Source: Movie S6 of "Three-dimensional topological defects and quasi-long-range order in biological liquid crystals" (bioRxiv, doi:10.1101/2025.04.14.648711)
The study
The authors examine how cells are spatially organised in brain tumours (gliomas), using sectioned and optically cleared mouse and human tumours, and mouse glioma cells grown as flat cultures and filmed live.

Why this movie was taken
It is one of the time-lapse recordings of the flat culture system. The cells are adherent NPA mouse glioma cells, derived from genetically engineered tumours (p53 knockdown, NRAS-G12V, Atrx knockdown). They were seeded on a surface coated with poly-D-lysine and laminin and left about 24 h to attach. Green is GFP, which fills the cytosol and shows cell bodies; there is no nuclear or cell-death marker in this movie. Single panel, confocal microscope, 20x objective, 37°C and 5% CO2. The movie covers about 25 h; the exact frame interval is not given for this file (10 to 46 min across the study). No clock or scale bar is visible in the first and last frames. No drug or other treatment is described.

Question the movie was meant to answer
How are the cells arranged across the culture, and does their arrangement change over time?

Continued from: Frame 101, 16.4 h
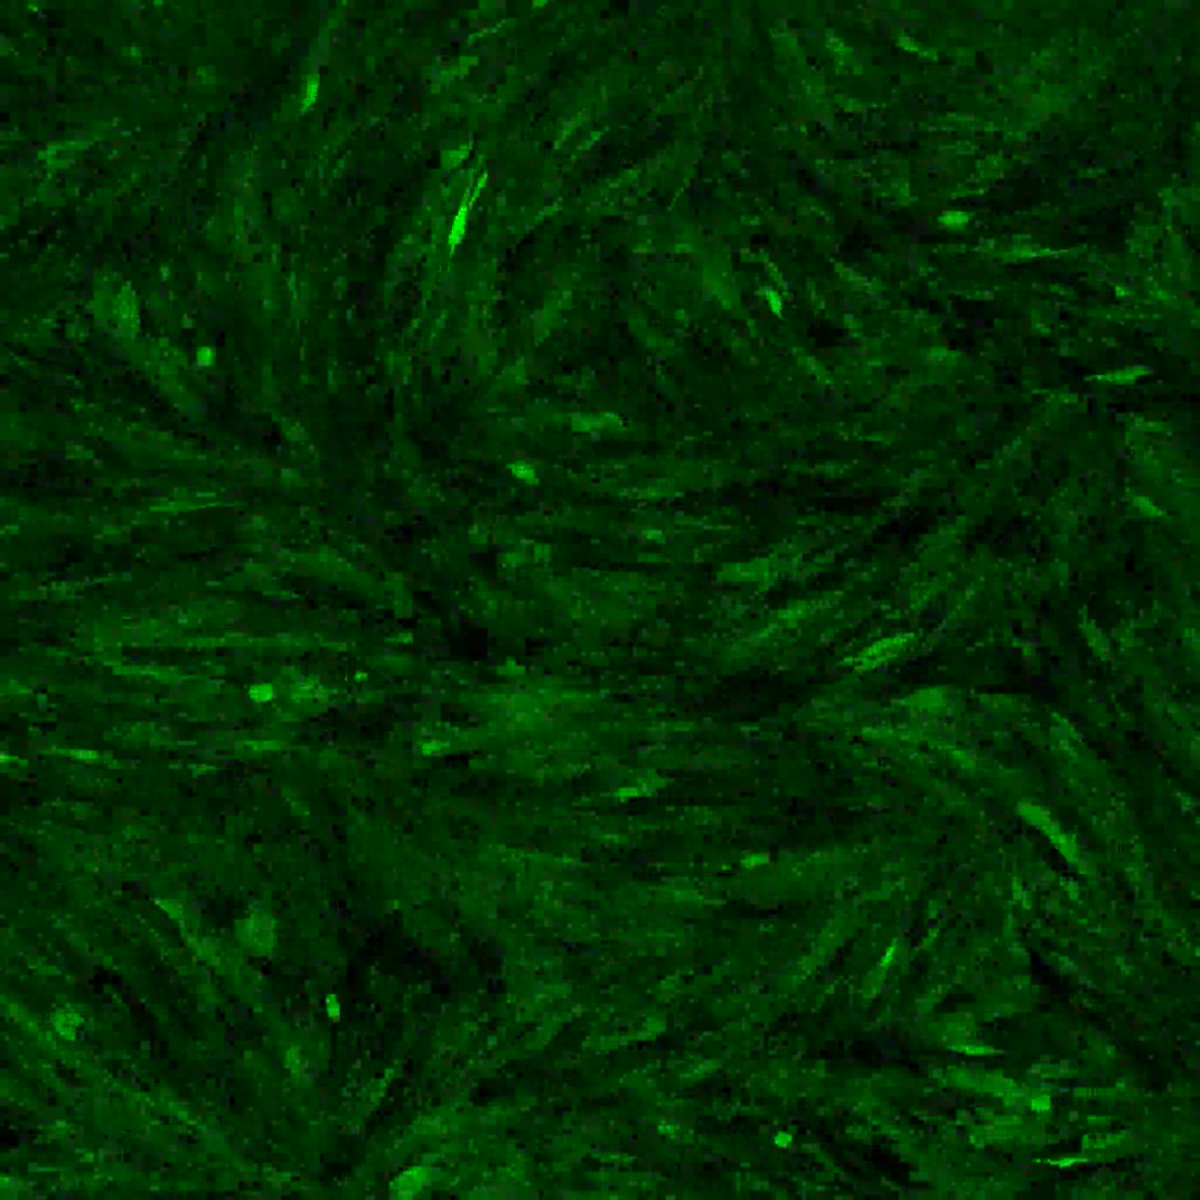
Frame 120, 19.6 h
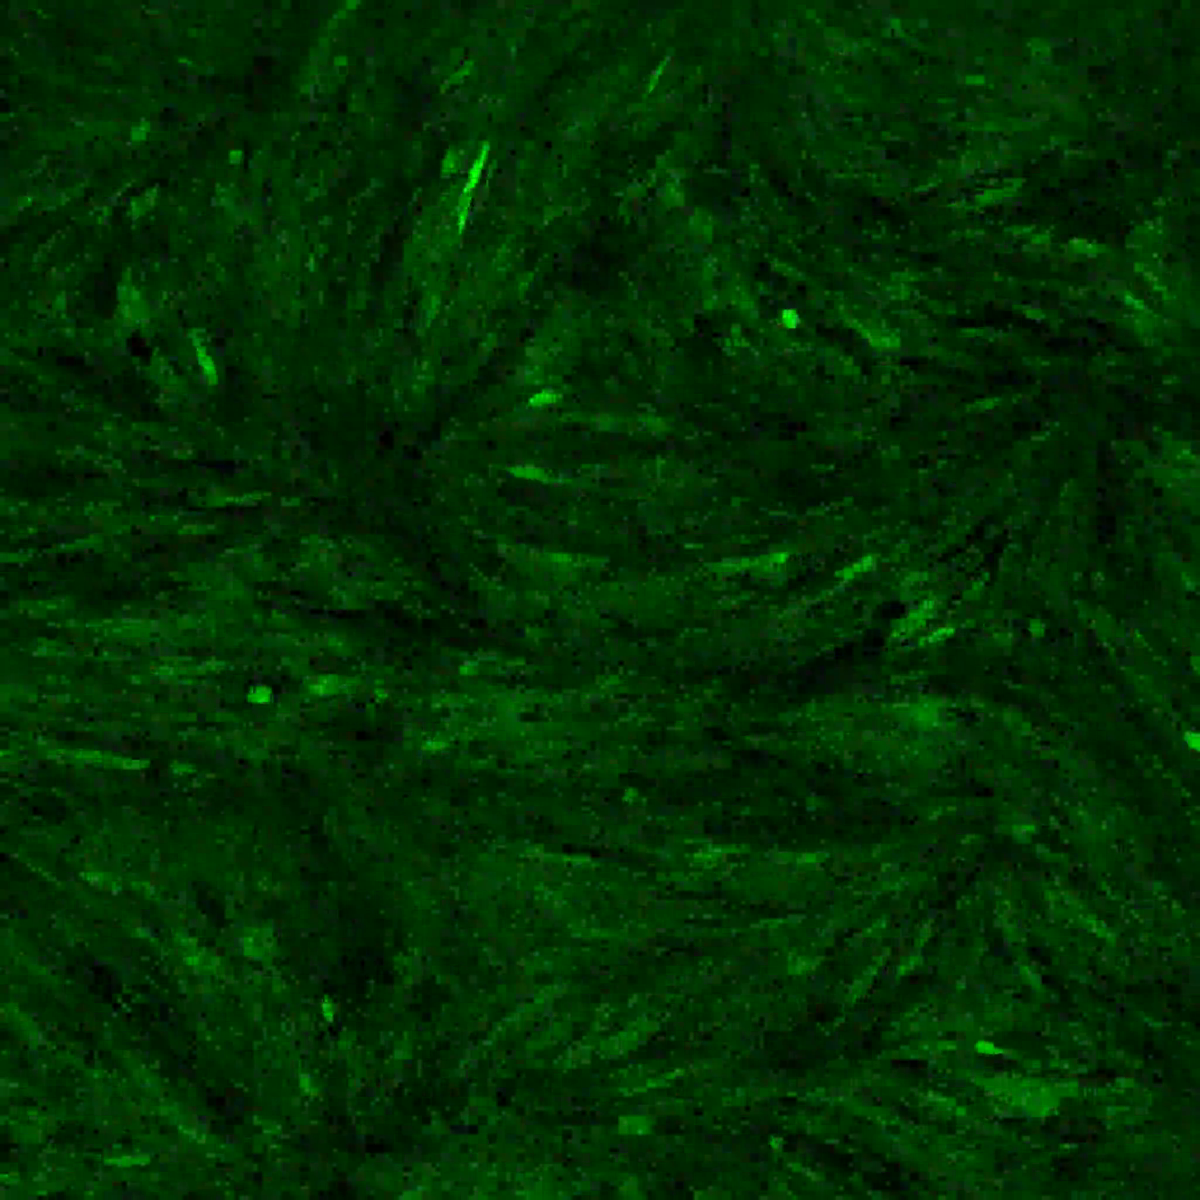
The glioma cells keep the bowl while its lower arc grows more continuous and a few cells still creep along it. Most now move slowly, about a sixth of a body length per hour. On the arc's right, two neighbouring bright spindles creep in the same direction along their curved axis, one by roughly a body length; the other broadens and splays as it goes. Cells at the arc's left barely travel, and the bright rod on the upper-left flank creeps upward, opposite to what one rotation would require. This fits crawling either way along a shared axis, as described for glioma streams (PMC7244185), better than a turning whorl.

Alignment still recruits cells: a compact arc cell slims in place, and a small round cell in the upper left becomes a spindle by about 18.1 h. In the upper core, a tapered cell rounds by 18.1 h, dims, then reappears as small bodies and finally a bright round one; detachment, death or mitosis all fit.

Low on the right, a long spindle shortens to a wedge by 18.6 h and is lost. Slim cells fan more distinctly from that site and meet cells lying crosswise beneath them, a three-armed arrangement where three orientations collide. The clearing low on the left mostly fills.

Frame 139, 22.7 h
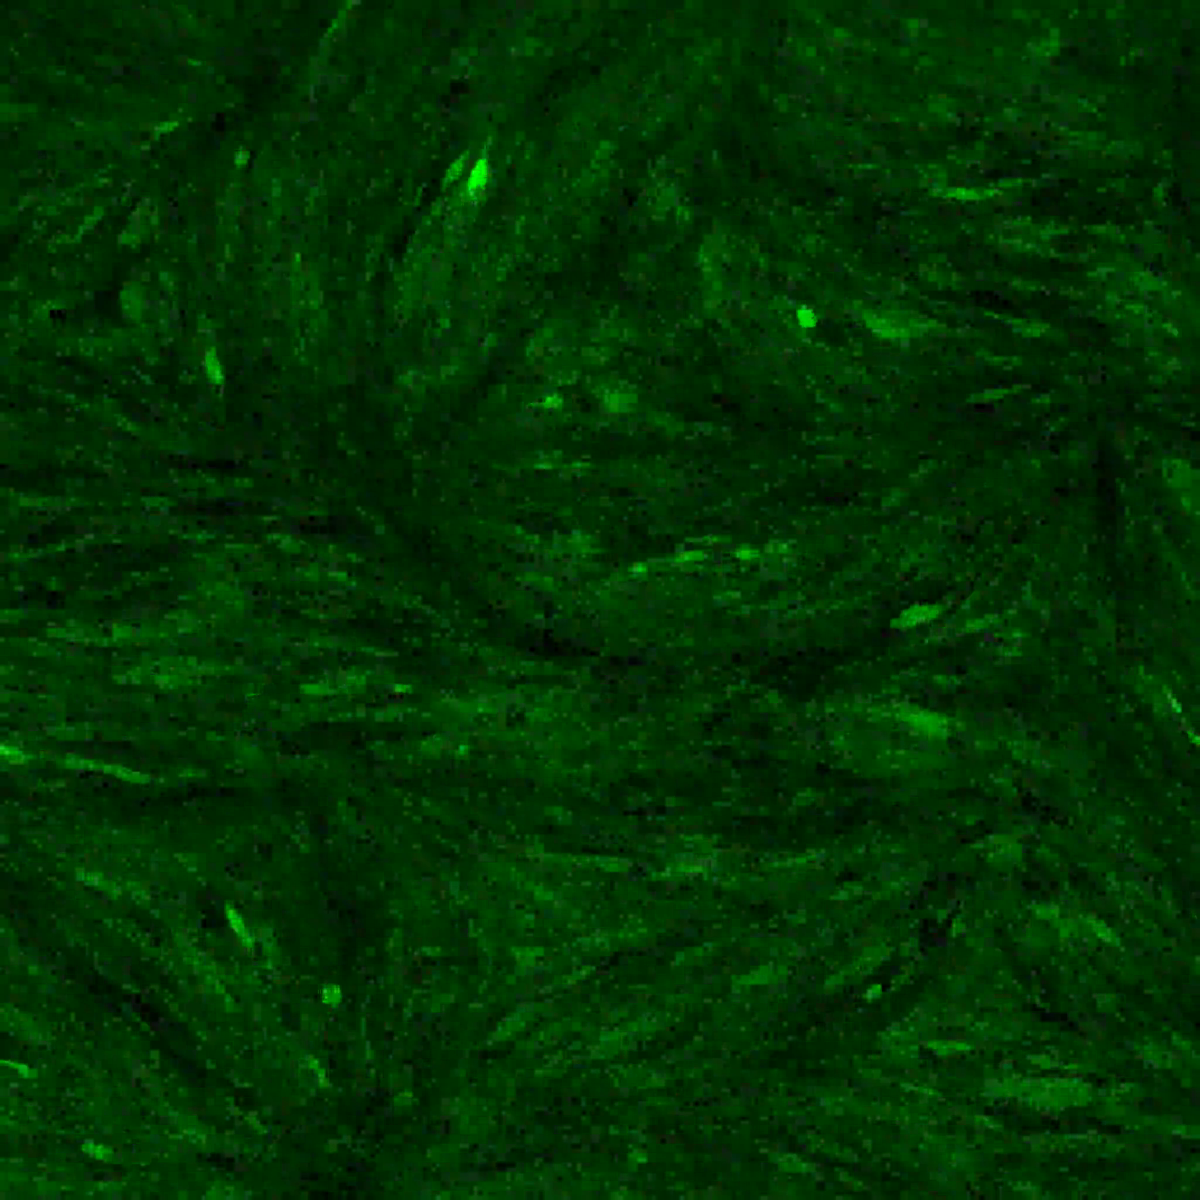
The glioma cells are holding the bowl with little change in its overall geometry, while cells within it slow, contract and perhaps divide. Almost no free space remains and alignment is no longer rising, so the sheet looks close to jammed; compression hides small movements of dim cells, but recognisable bright ones have slowed as well. On the lower arc, a bright spindle thickens by 20.6 h, then two bright bodies draw apart along the arc from 21.7 h. Division along the local axis would fit, but overlapping spindles sliding apart fit equally, since two bodies were already hinted at 20.1 h. To their right, the wedge-shaped cell becomes a smooth spindle almost in place as the gap beside it closes, so the short stream I suggested did not continue there.

On the upper-left flank, the bright rod shortens into a teardrop by about 21 h without advancing further, probably by actomyosin contraction. The round body in the upper core stays compact for three hours, making ordinary mitosis less likely than detachment or death.

Low on the left, a blunt cell slims into a spindle along its neighbours by 21.7 h, so alignment still recruits cells.

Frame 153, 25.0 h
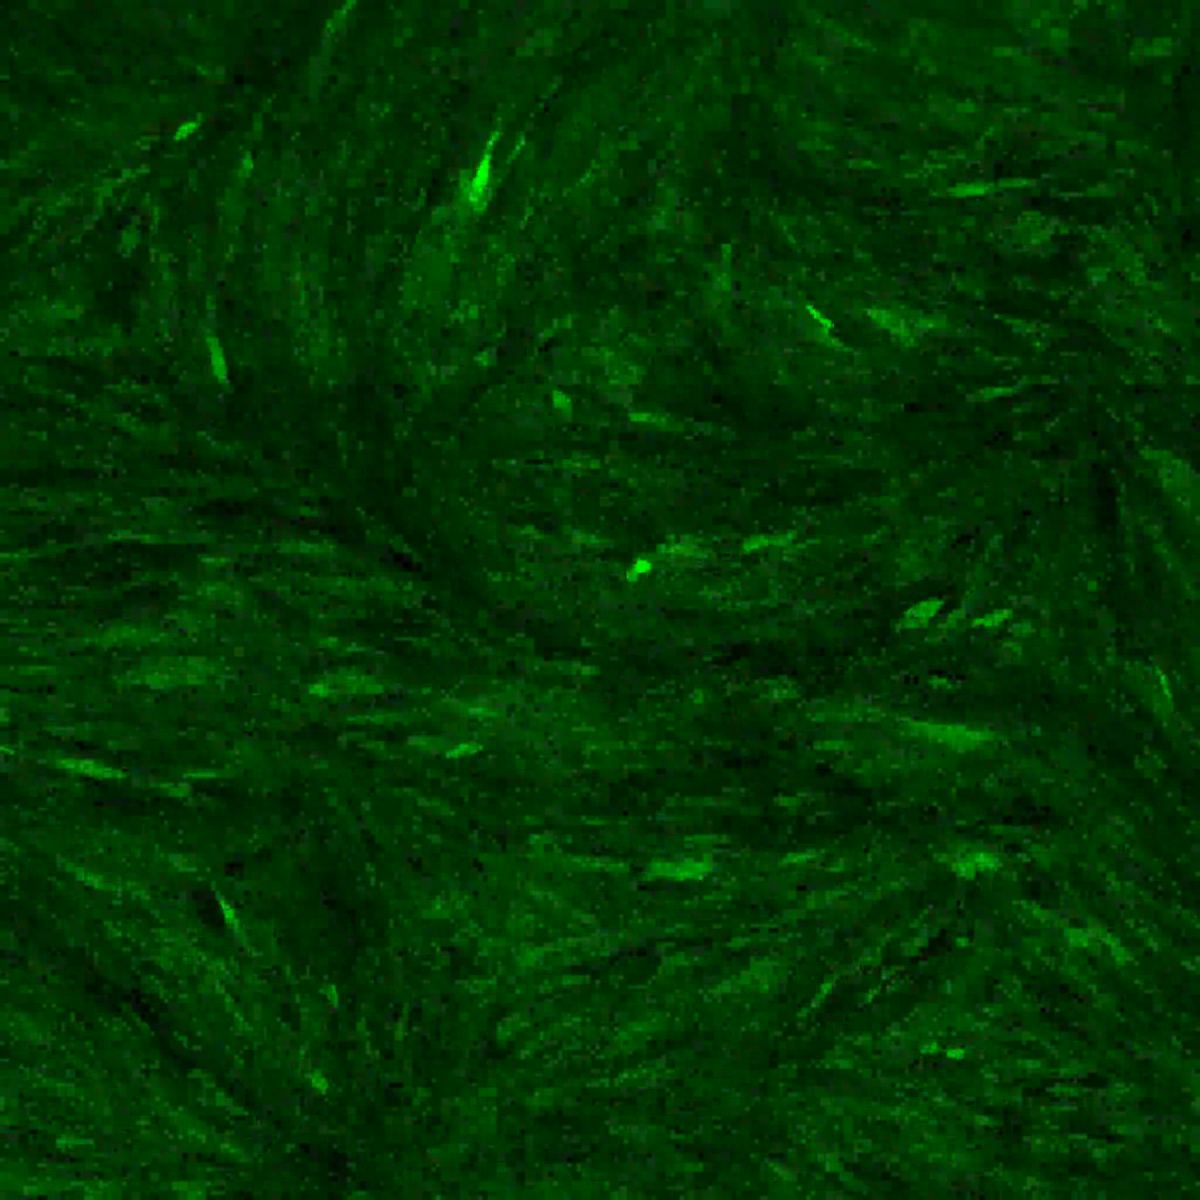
The glioma cells end the day with the bowl and the fans beside it still in place, and rounded cells are rejoining the pattern. In the upper core, the long-compact round body turns angular by 23.5 h and is a slim spindle by 24.2–24.7 h, so detachment or death, which I favoured, now looks wrong; reversible rounding or delayed mitotic exit fits better. Low on the left, another round cell thins along the fan's local axis. On the lower arc, a spindle end instead rounds into a bright body by 23.5 h and stays compact, with mitosis or loosening both possible.

Low on the right, the gap in the fan narrows to slits as slim cells draw out along it, while a broader cell spreads at the fan's apex; cells lie crosswise beneath, so three orientations still meet there. Bright cells now cover only about a tenth of a body length per hour. Over 25 h, then, local alignment matured into larger curved domains and came to rest with some disordered points left. Contact guidance and crowding probably drove the ordering, with cells crawling along local axes; the whorl itself opened about halfway through, and no sustained rotation was demonstrated.

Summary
NPA glioma cells grip laminin, probably through integrins, and crawl, stretch and round up while crowded against neighbours; on poly-D-lysine without laminin these cells failed to form streams in other work (PMC11095212). At 0 h the culture is nearly confluent, with short spindles and polygonal cells aligned only in small patches. Slimmer cells lie side by side in shallow arcs by 3–5 h, and a nearly closed whorl is clear by about 9 h. It opens into a bowl by about 11.5 h, which persists to 25 h beside fans where differently oriented patches meet. The cells meanwhile fill the free space, from about 14% of the area to about 1% by 15 h, and slow: recognisable bright cells drop from nearly half a body length per hour to about a tenth. Gaps open and reseal within tens of minutes to hours, probably by spreading. Individual cells alternate between spindle and compact forms and crawl mainly along the local axis. Contact guidance under crowding probably drives the ordering, and crowding may then arrest it. Proliferation may contribute, but GFP allowed no secure identification of divisions, and apparent deaths remained unproven; some of the cells I suspected of dying re-elongated.

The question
The cells form a patchwork of locally aligned domains, and the arrangement does change. Alignment averaged over a few cells, on a scale from 0 (none) to 1 (perfect), rises from about 0.3 at 0 h to 0.5 at 9.9 h and 0.55 by 15 h, then stays flat. Comet-like and three-armed disordered points fall from about 30 of each kind to about 10 by 10.9 h and level off without vanishing. Myoblast sheets behave similarly, with pairs annihilating and a stationary remainder (PMC10019763). The frames at 0, 4.8, 8.1 and 10.9 h show the change best; 25 h shows that the pattern persists. Most of the ordering precedes heavy image compression, which exaggerates late smoothness and stillness, although bright, well-resolved cells slow too. No lasting rotation was found: only a weak anticlockwise drift around the whorl at 9.2–10.4 h, barely above chance. One field cannot establish how general the time course is, although another GFP recording of this culture system already starts in large curved domains.

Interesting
First, rounding was often reversible. One upper-left cell blebbed, shrank to less than half its area at 5.9 h, broke into lobes at 7.2 h, yet became a spindle by 8.6 h. An upper-core cell stayed compact for about four hours before becoming a spindle by 24.2 h. These could reflect loosened adhesion, delayed mitosis or recovery from the brink of death. Their identities rest on position between frames; nuclear and caspase reporters with frequent imaging would separate the causes.

Second, the whorl was temporary, but the comet-like point on its left side stayed close to one place from about 9 to 25 h. As motion dies away, remaining disordered points may be trapped, and could then set where cells gather, stall or die. Persistence is clear, trapping and function speculative. Mapping orientation, cell density and cell death in uncompressed data, then perturbing contractility or cell number, would test this.

Third, cells share an axis without sharing a direction. Tracked cells moved preferentially along the local axis, yet nearby cells moving along the same line went the same way only about half the time (45–61%). Agent-based glioma models predict such two-way streams at high density (PMC7244185). Confidence is moderate, because tracks are short and favour bright cells; sparse nuclear labelling would settle it.

